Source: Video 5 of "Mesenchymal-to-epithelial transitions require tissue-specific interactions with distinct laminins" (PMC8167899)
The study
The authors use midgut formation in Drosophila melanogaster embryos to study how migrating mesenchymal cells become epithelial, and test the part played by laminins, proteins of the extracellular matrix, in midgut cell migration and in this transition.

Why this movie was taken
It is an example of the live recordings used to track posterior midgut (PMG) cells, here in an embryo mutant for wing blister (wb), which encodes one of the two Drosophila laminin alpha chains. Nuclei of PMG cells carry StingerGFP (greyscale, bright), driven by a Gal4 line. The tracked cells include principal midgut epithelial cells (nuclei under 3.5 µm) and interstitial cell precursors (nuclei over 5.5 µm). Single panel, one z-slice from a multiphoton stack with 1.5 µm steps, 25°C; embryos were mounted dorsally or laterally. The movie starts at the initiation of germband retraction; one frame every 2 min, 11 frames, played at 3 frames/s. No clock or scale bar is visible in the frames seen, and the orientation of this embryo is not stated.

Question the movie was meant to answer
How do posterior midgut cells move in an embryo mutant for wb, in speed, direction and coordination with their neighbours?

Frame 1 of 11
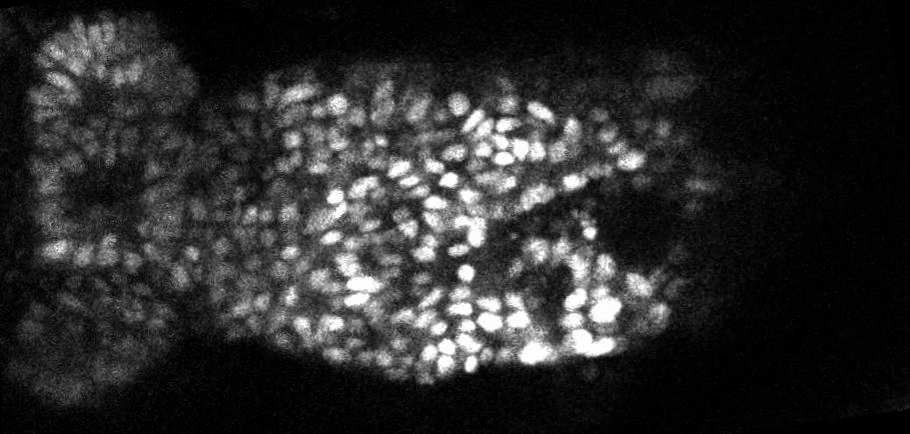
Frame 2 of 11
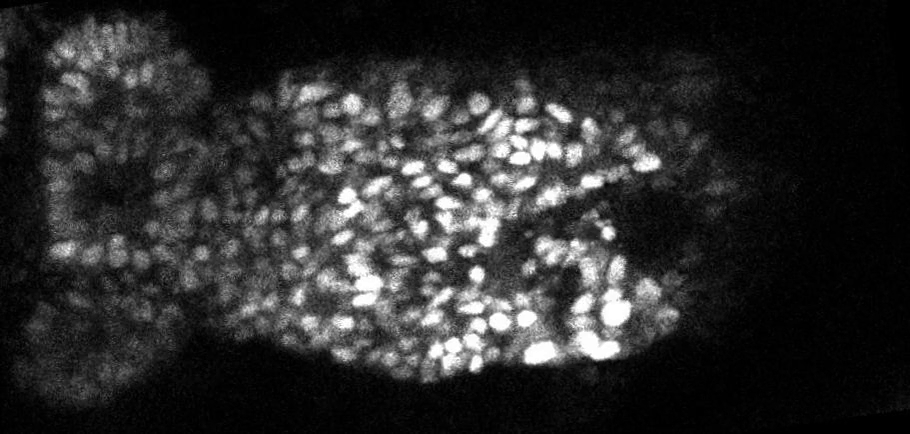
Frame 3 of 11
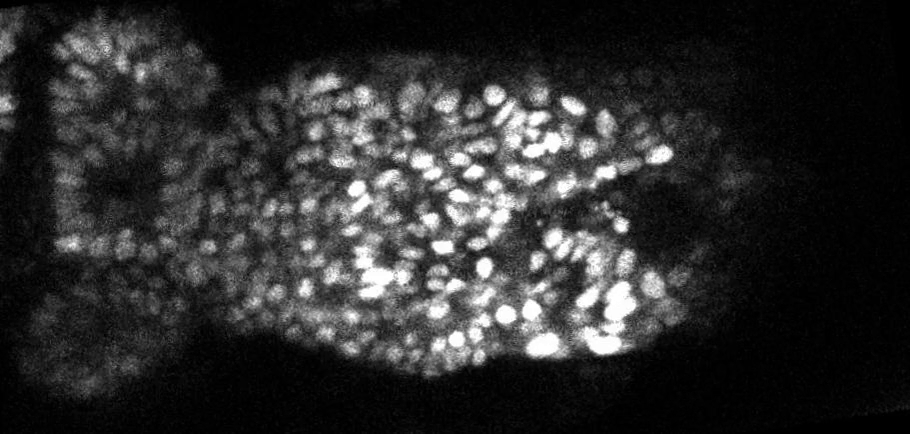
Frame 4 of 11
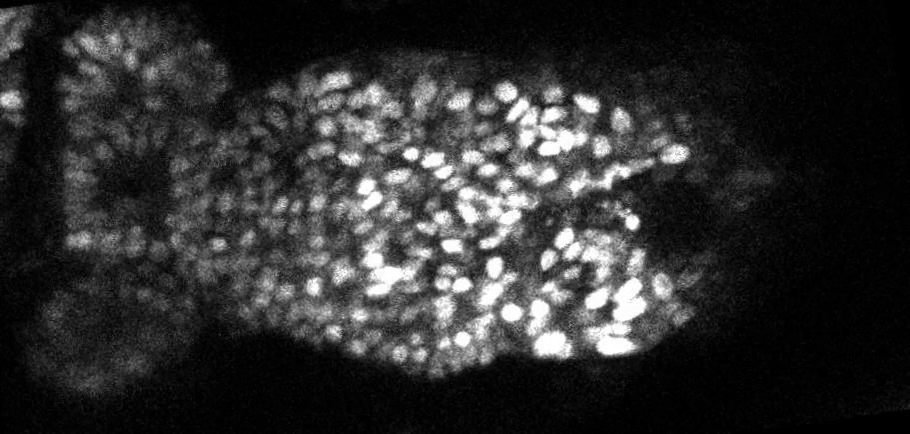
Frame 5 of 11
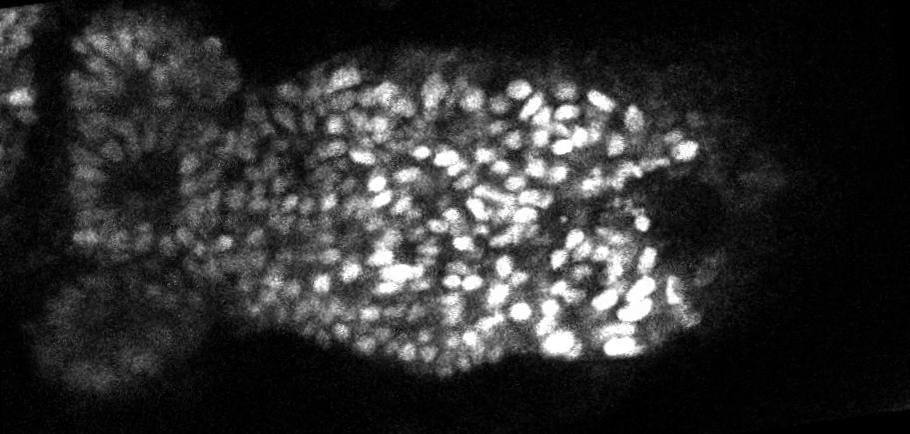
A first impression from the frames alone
Two arms of one PMG primordium advance unequally, shearing past each other while most local neighbours stay together. Seen: the cluster and yolk-facing tip of one arm move roughly 1.6 times as far as the hindgut over the movie, while the large marginal nuclei of the other arm clearly lag the hindgut. Most followed cells in each arm keep their neighbours. Established: the two arms normally migrate along separate visceral mesoderm tracks. Inference: losing Wb may leave cell-cell cohesion intact but decouple the two sides, perhaps because substrate or traction is uneven. A tilted slice or normal left-right variation could give the same picture.

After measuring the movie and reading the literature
One flank of migrating gut moves farther
In one laminin-mutant fly embryo, one side of the migrating gut tissue moves almost twice as far across the image as the other, but the change is smooth from side to side and weaker versions appear in other embryos, so nothing here shows that the missing laminin uncoupled the two sides.

The cause cannot be tested on the released files: there is one wb movie, one slice, and no stated orientation.

The posterior midgut migrates as a cohesive mass along the visceral mesoderm. The first reader saw one arm outrun the other in a wb embryo and proposed that Wb loss leaves local adhesion intact but uncouples the two sides.

The unequal movement is real in the image. In 20 minutes the upper arm moved a median 109 px, the hindgut 74 and the lower arm 60. All 31 upper-arm tracks beat the hindgut median and 15 of 19 lower-arm tracks fell behind it; the four exceptions lie within a smooth gradient. Synthetic movies show that the tracker recovers imposed shear and invents none. Stricter linking of single nuclei gave similar medians, though only 5 of 55 and 4 of 34 nuclei linked through every frame. Rigid rotation does not fit.

"Two arms shearing past each other" is not right. Displacement declines smoothly across the tissue, and a step at the gap improves the fit by at most about 9%. This is one sheared sheet, with a weaker gradient of the same sign in the hindgut region. Nuclear size does not explain it.

I first favoured an oblique slice hiding the slow flank's path in depth. The check weakened that: about 22 um of hidden motion would be needed, but several large lower nuclei stay in the slice in all 11 frames, and bright areas grow on both sides. A real in-plane difference with an ordinary cause, such as one edge lagging as the tissue bends in an obliquely mounted embryo, or normal side-to-side variation, is now the best inference (about 68%). Against it, the lateral wild-type shaft shows no such gradient, and wb has the largest value of all movies.

Dependence on Wb is not shown. Milder gradients appear in 2 of 5 other movies, sar1 and, on the opposite side, LanA; wild type and LanB1 are weak. With one embryo per genotype, a wb effect is neither shown nor excluded.

The paper already draws these unequal tracks on this embryo (Fig S3 g,h) without comment in the passages read, and reports slower, less coordinated wb migration in seven embryos. Searches found no report of unequal midgut flanks in laminin mutants. The nearest other results concern cell types after E-cadherin loss and visceral mesoderm in wb mutants. What is new is only a measurement of one movie.

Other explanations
A. Projection: the slow flank hides its path in depth (about 15%; this was my first choice and was lowered after the check). For: V1 x-displacement drops to -6 to 71 px at the curling tip; bright area of lower nuclei grows, 230 to 403 px, but the upper arm's grows too, 118 to 258, so this does not separate the flanks. Against: equalising the path lengths needs about 94 px, near 22 um, of depth motion (rough scale), yet several large lower nuclei, 5.5 um class, are followed by eye in the same slice through all 11 frames.
B. Wb loss decouples the arms through uneven traction (about 10%). For: largest gradient is in wb; neighbours stay together. Against: no clear step, milder versions in sar1 and LanA, n=1, published neighbour coordination is lowered in wb.
C. Slower large ICPs in the lower arm (about 5%). For: ICP/PMEC speed below 1 in 7 of 7 wb movies. Against: mean 0.928, P=0.547; nuclear size alone R2 0.08, adds 0.91 to 0.92; size estimate is rough.
D. Drift, in-plane rotation or tracking error (about 2%). Translation cancels; rigid rotation needs dy/dX near +0.166, found +0.009; synthetic controls pass.

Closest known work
Nearest: PMC8167899 (opened) - same embryo, same tracks in Fig S3; reports slowing and lower coordination. Left as new: only the measured flank gradient in this one movie.
PMC4557277 (opened passages): same tracking; E-Cad loss uncouples ICPs from PMECs, wild-type speed ratio near 1. Between cell types, not flanks.
PMC3174947 (opened passages): wb loss impairs caudal visceral mesoderm migration, which was scored branch by branch; different tissue, no left-right comparison in passages read.
PMC9281564 (opened passages): review of PMG migration on visceral mesoderm; no flank asymmetry in passages read.
PMC5997448 (abstract only): chiral sliding twists the hindgut; different tissue.

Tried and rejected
Frame repeats (none in main; V2 has 11 distinct frames). Rigid rotation. Nuclear size. Large step at the gap. Tracker bias. Hidden depth motion as the main cause: lowered because nuclei stay in the slice. A check did not save its tracks; no numbers from it are used. Automatic nucleus linking mostly failed over the full movie (median life 2-4 frames), so single-nucleus support is small. V2 and V6 have fewer tracks (127, 97), and their flank ratios are rougher. V1 is not matched in scale or stage.

